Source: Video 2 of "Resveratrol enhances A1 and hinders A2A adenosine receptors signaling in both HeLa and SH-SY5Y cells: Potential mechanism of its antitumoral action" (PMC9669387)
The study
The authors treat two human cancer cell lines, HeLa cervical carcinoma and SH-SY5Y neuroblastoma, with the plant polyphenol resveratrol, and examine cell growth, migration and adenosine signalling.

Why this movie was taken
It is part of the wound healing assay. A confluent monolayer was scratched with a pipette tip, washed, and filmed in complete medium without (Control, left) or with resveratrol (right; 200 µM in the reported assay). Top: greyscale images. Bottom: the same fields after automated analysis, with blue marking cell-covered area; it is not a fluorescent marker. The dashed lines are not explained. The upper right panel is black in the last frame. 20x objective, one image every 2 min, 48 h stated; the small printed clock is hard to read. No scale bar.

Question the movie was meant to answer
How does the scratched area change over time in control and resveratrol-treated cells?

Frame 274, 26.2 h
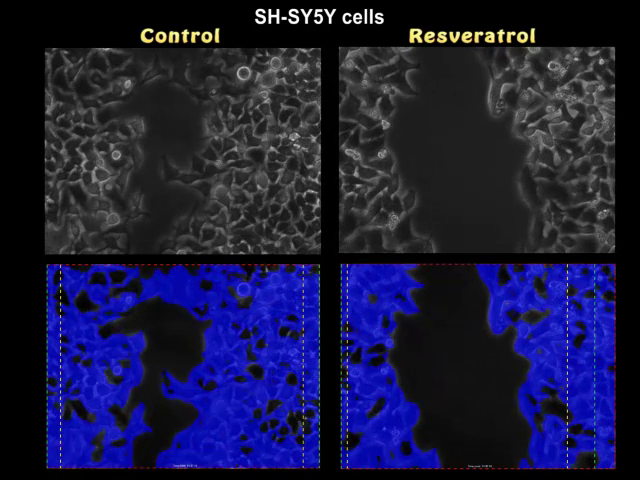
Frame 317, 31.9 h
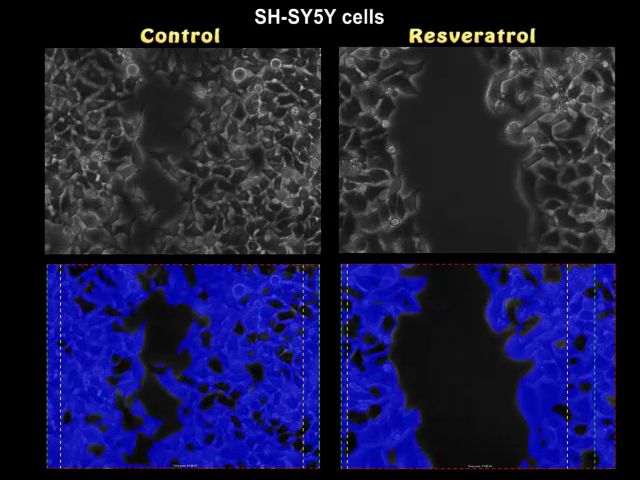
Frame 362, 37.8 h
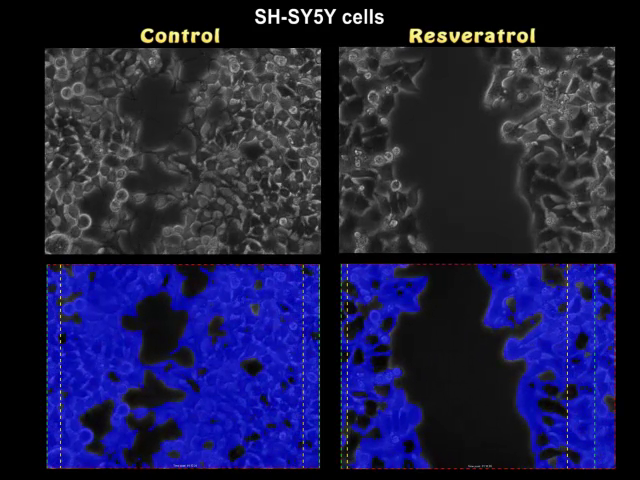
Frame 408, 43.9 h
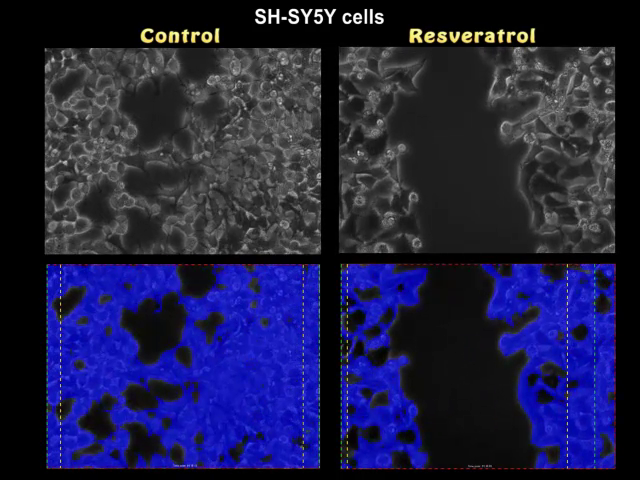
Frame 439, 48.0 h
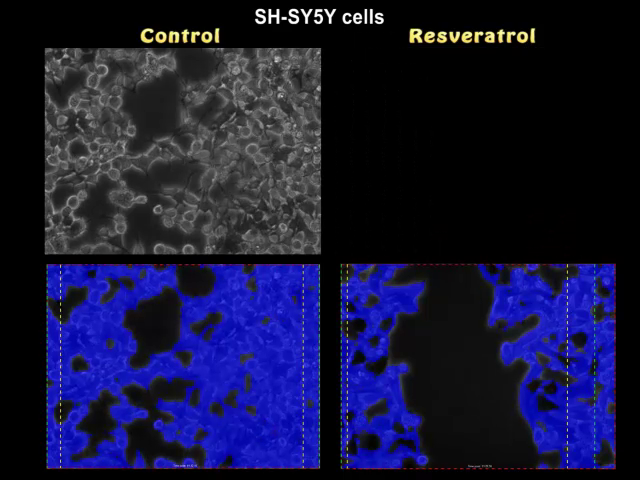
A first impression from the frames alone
A fully encircled pocket stops closing for about 20 h while its rim stays active. Seen: the pocket is about the same size at 28.7, 35.6, 43.9 and 48.0 h. From about 41 h rim cells push blunt lobes into it, and these are lost by 48.0 h. Established: small enclosed gaps often close by crawling or by actin-cable contraction. Inference: protrusion here is balanced by retraction. Possible causes are tension toward the bridges, a non-adhesive or scraped patch of substrate, or general decline of the culture. The stall begins well before the late reopening, so medium exhaustion alone may not explain it.

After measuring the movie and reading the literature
One wound pocket nearly stops closing after 30 h
In one untreated neuroblastoma culture, the largest leftover pocket of a scratch closes in fits and starts after about 30 h and ends still open, while its outline keeps changing and the three other gaps in the same view also stop closing, though at different times.

In the untreated SH-SY5Y culture, cells meet across the scratch and leave enclosed pockets. The cause of what follows is untested, because the movie has no label for membrane, actin, matrix or force, and there is one pocket in one field.

The largest pocket does nearly stop closing, but not as first described. It is cut off from the lower gap at 29.4-30.1 h, and its closing slows at about 30 h from over 200 to about 29 px/h. It then goes in steps: almost still at 30.5-34 h, a new closing bout at 34-37 h, then slow to the end. Area falls 30% from 28.7 to 47.9 h. So it is neither constant for 20 h nor steadily stalled.

The rim is active. Area opened and closed grows with the time interval, with closing slightly ahead. Right wall and floor move in, the lower-left wall moves out, and the empty area shifts left. Two blunt lobes last from about 40 h to frame 430 and are gone by frame 432.

What holds it open? The favoured reading, at about even odds, is that net spreading runs out in the culture. Four of four tracked control gaps stop closing and three of three others end larger than their minimum. The paper's plots agree: six of six control curves leave their rise near 30 h, though one still creeps up. Flow falls mildly while inward drift of both sheets nearly vanishes.

Several measurements go against this. The four gaps stop between 27.8 and 35.5 h, not together. While the pocket paused, the middle gap closed fast, though this is only one of three neighbours. The HeLa pocket closed past 30 h, and the HeLa resveratrol gap does not share the turn at 33 h. A local effect of tension, size or shape remains open, but the pocket resumed closing while enclosed, which speaks against a fixed balance.

A wholly fixed bare patch is unlikely but only modestly tested: 21-32% of the final pocket had been clearly covered before, 8-13% by the strictest rule, and a core was never covered. Compression leaves open whether thin cell margins enter the pocket.

Gaps that stay open over defined non-adhesive discs and long-lived holes in a model are known. This is one further, unreplicated case, within a plateau that the paper plots but, in the passages read, does not discuss.

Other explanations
1. Local tension, size or shape of this pocket (about 28%). For: slowing coincides with enclosure (29.4-30.1 h); neighbouring middle gap closes meanwhile; walls move asymmetrically. Against: the neighbour comparison rests on 1 of 3 other gaps (middle; the south gap had its minimum at 33 h and the north-east gap was growing); the pocket resumes closing at 34-37 h while still enclosed. Force and actin untested.
2. Fixed non-adhesive or scraped patch (about 12%). Against: the empty area moves; of the final pocket, 32% (greyscale) or 21% (blue mask) had been more than 2 px inside covered area for at least 8 frames. But only 13% and 8% at more than 6 px, so the test is modest, and a core of about 920 px was never covered after 28.7 h. Matrix staining would be needed.
3. Thin cells already in the pocket, lost by low resolution and compression (about 7%). Core texture SD 0.9-1.3 grey levels against 0-0.5 in the open resveratrol gap; halo or compression could give this, and block artefacts are visible. Not excluded.
4. Drift, focus or repeated frames (about 3%): no repeated greyscale frames at 285-439, gaps move in different directions. Focus not tested separately.

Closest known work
Nearest opened: PMC4309897 (passages): HaCaT gaps over non-adhesive discs close at 100 um, only partly in about 80% of cases at 150 um, hardly at 200 um; adhesive 100 um gaps close in 3.6 h. Same: an enclosed gap of this order left open. Differs: defined non-adhesive patch; here part of the final gap had been covered. Left as new: only the stop-and-go course and sideways shift of 1 wound remnant in SH-SY5Y, without mechanism.
PMC13469578 (opened, passages): model of holes set by friction and activity, long-lived meaning about 7 h or more; spontaneous holes, not wound remnants.
PMC10008632 (opened, passages): contraction opens holes in dense smooth-muscle sheets; like the late re-opening, but other cells and leading to clusters.
PMC5990758, PMC12527913 (not opened; openings seen): density and migration speed; rim curvature and closing mode.
PMC9669387 (source, opened): culture-level plateau.

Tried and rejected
Same size from 28.7 to 48 h: rejected. Encircled at 28.7 h: rejected. Single steady 20 h stall: rejected, a closing bout at 34-37 h interrupts it. One synchronous turn of all gaps: rejected, breaks spread from 27.8 to 35.5 h. 'Other gaps halve at 30-34 h' as a general contrast: narrowed to 1 of 3 gaps. Pocket break fitted from 30.5 h: unstable, 37.0 or 46.2 h depending on window, so the 36.8 h break of a check is not relied on. Unclipped mask area before 36.5 h, hole counts and shortest-lag rim changes: too noisy. Optical flow used only as a broad trend.

